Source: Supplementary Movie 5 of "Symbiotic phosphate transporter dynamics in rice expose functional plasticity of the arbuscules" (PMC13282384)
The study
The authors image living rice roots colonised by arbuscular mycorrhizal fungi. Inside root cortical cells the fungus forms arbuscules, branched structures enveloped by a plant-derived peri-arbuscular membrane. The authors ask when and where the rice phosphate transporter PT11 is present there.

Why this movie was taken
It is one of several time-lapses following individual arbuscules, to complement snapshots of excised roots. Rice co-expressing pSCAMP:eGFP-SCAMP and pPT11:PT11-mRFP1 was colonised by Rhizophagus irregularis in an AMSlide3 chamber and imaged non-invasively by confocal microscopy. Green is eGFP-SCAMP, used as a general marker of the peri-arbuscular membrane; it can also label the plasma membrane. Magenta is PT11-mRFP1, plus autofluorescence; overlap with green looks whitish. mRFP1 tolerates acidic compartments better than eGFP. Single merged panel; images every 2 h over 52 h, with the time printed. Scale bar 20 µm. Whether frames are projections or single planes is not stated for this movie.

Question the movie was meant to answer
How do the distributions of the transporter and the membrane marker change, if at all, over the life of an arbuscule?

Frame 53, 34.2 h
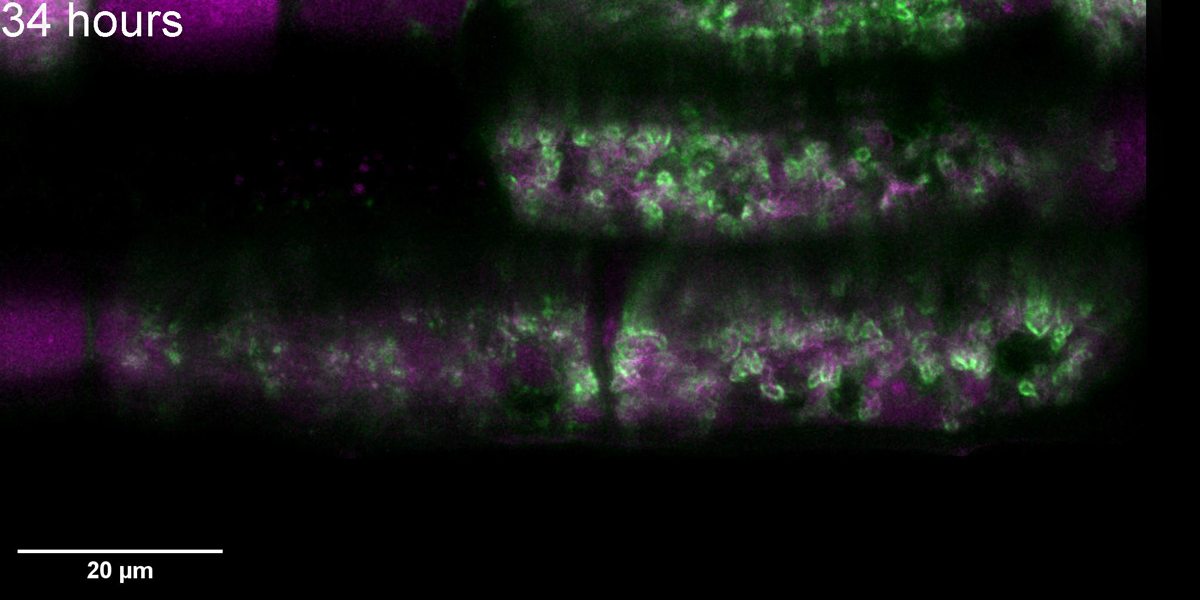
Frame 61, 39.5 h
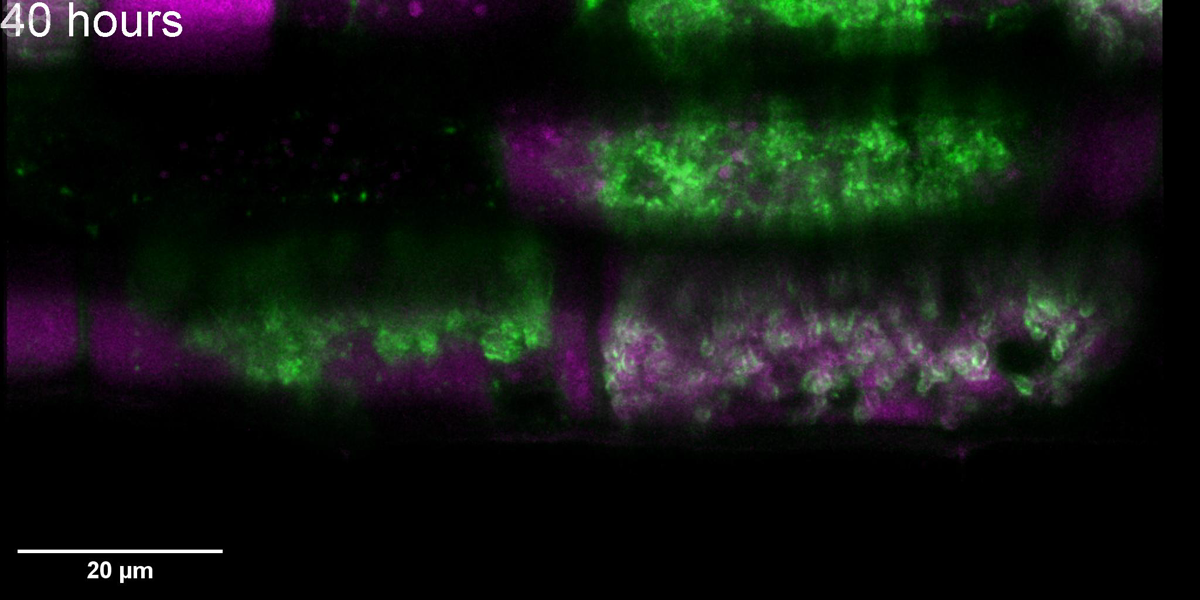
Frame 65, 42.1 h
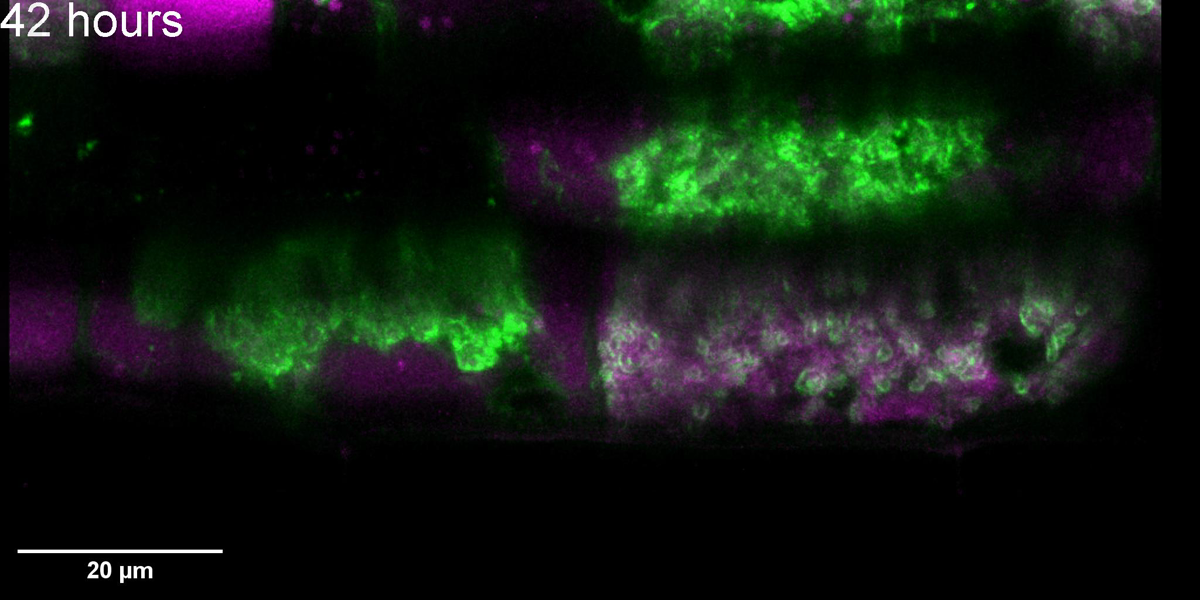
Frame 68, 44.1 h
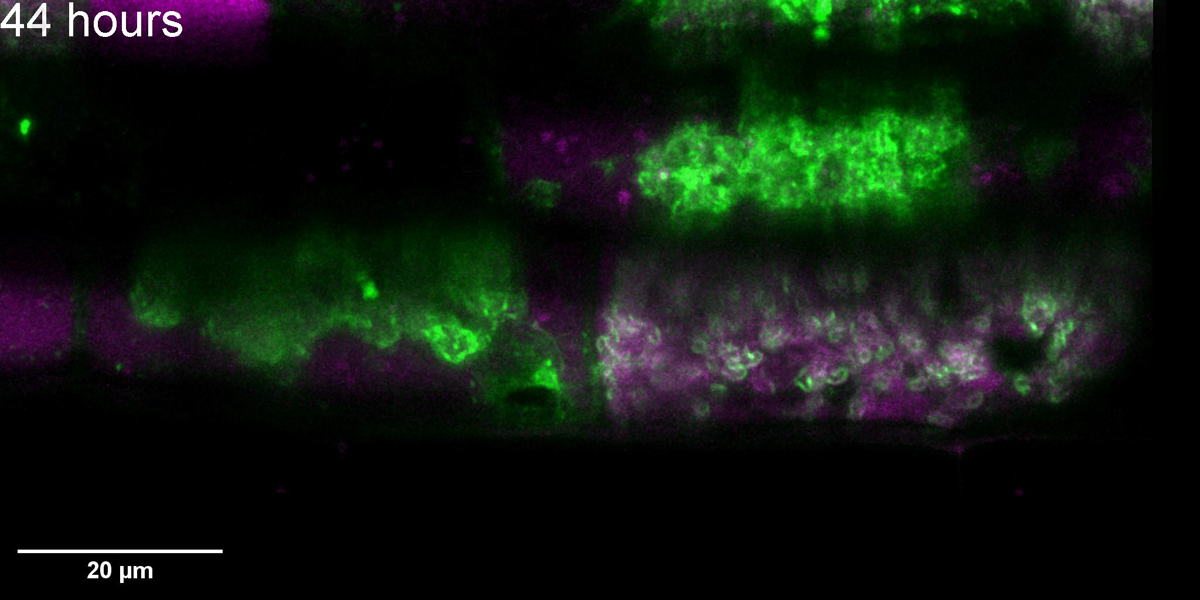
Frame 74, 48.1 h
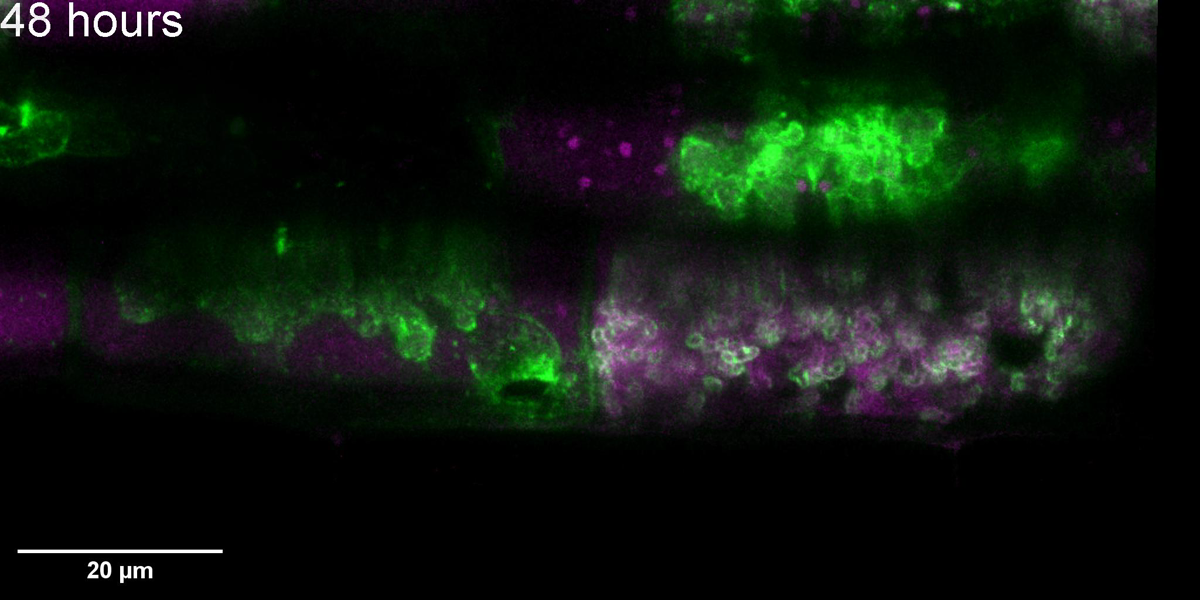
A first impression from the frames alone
SCAMP rises during collapse by more than compaction should give. Seen: SCAMP becomes much brighter as the loops turn granular. Earlier notes estimate that total SCAMP rises nearly a third in the upper cell from 36 to 42 h. The out-of-focus signal beside the lower left arbuscule also turns SCAMP-rich and PT11-poor, while the equivalent haze in the lower right cell stays mixed, so the change extends beyond the focal plane. Inference: the host may direct secretory or endosomal traffic to the dying arbuscule, perhaps carrying hydrolases. Relief of eGFP acid quenching, movement of membrane in depth or higher SCAMP expression are rivals.

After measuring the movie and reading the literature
Membrane marker rebounds briefly as arbuscules collapse
As two of these fungal structures shrivelled inside rice cells, the plant membrane marker around them brightened by about a quarter to nearly a half for a few hours, but only back to its earlier level and in flattened images, so squeezing and shifting of existing membrane is a likelier cause than new delivery, though neither was tested directly.

Untested first: these merged maximum projections cannot give total SCAMP per cell, and no FRAP at collapse onset exists here, so the cause of the brightening is inferred.

Rice cells wrap each fungal arbuscule in plant membrane, marked by eGFP-SCAMP. The first reader saw it brighten during collapse by more than crowding should give, and proposed new membrane traffic.

The brightening is real in 2 of 2 collapsing cells. From 36 to 42 h green rose 1.28-fold in the upper cell, while its bright area fell to 0.86 and PT11 halved, and 1.44-fold in the lower-left cell with its haze. The uncollapsed neighbour stayed at 1.01, and its haze did not turn green while the lower-left haze did.

Two facts narrow it. First, 36 h is a trough: both cells were as bright at 22-24 h, rebounding to 0.98 and 0.97 of that peak and falling by 52 h. Against this, the neighbour also dimmed and did not rebound, so a relative rise of about 27% survives. Second, the frames are maximum projections, so the haze is not a separate plane, and lower-left signal moved toward it. With total fixed, simulated compaction adds 4-18% if depth shrinks and nothing if only length does. That falls short of the measured rise; a depth or scattering change must be invoked.

Other movies are mixed. A rebound follows a dip in 7 of 7 regions of movies 2, 6, 3 and 1, with extremes chosen to maximise it; counting this movie, 7 of 9 exceed their neighbour, and both movie 2 regions do not. With a fixed rule, 3 of 15 regions pass their earlier peak by over 10%: one is a rule failure, but two movie 4 cells (1.20 and 1.13, no neighbour control) speak against redistribution alone.

The nearest published test used the same line and chamber. Bleached eGFP-SCAMP recovered within 4 h around young but not collapsed arbuscules, read as a stable pool (PMC11808451). It argues against sustained delivery but did not sample onset.

The source paper shows SCAMP-bright, PT11-poor clumps (Fig S8; Fig 4), and in Fig S2 a collapsing cell brightens without remark. No per-cell SCAMP time course was found.

I favour redistribution of existing membrane (about 70%) over an early delivery pulse (about 15%). What is left as new is the rebound's time course, opposite to PT11, in the cells counted here.

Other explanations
New secretory or endosomal delivery of SCAMP: about 15%. FOR: excess over simulated compaction; 7 of 9 ROIs rebound above the neighbour; movie 4 v and vii pass their earlier peak. AGAINST: 12 of 15 ROIs do not pass it by more than 10%, and one more is a rule failure; no FRAP recovery at collapsed arbuscules. Hydrolase cargo is not tested by any image here.

Relief of eGFP acid quenching: about 6%. FOR: mRFP1 but not eGFP is visible in the vacuole. AGAINST: SCAMP termini face the cytosol (established knowledge; my search, a check, did not retrieve it). Needs a pH-insensitive tag; not available.

Field-wide gain, focus or display change as sole cause: about 5%. FOR: in movie 2 the neighbour rose as much, 1.38 and 1.30 against 1.19 and 1.27. AGAINST: lower-right cell x1.01 here.

Green autofluorescence of collapsed material: about 4%. FOR: late-collapse autofluorescent mass. AGAINST: signal outlines rings; Fig 3B shows no evident green at collapse without eGFP.

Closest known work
Nearest: PMC11808451 (AMSlide, McGaley et al. 2024; opened). Same: eGFP-SCAMP line, fungus, chamber, collapse time-lapse with branch withdrawal and clumping; FRAP shows no SCAMP recovery within 4 h at collapsed arbuscules. Differs: no per-cell SCAMP measurement through collapse onset. Left as new: only the dip-and-rebound time course of projected SCAMP, opposite in sign to PT11.

PMC13282384 (source; opened). Same: SCAMP-bright, PT11-poor collapse in S8 and Fig 4. Differs: snapshots, no time course.

PMC7145992 (SNAREs in AM; not opened) and PMC5784984 (late-stage defensin MtDefMd1; not opened): leads only, for secretion at the arbuscule.

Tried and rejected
Field-wide gain or display change in this movie: rejected by the flat neighbour. Clipping: too rare. Compaction alone: insufficient in simulation. Haze as an independent plane: rejected. Length of the upper cell by threshold: failed, not used. My first reading that movie 4 shows no rebound and that no cell passes its mature peak: withdrawn after per-cell boxes, v 1.20 and vii 1.13. The fixed split rule also misfires on movie 2 left, and splits the main cells early, at frame 43. Literature searches on SCAMP at collapse, hydrolase delivery, SCAMP topology and Kobae's work gave no direct match.

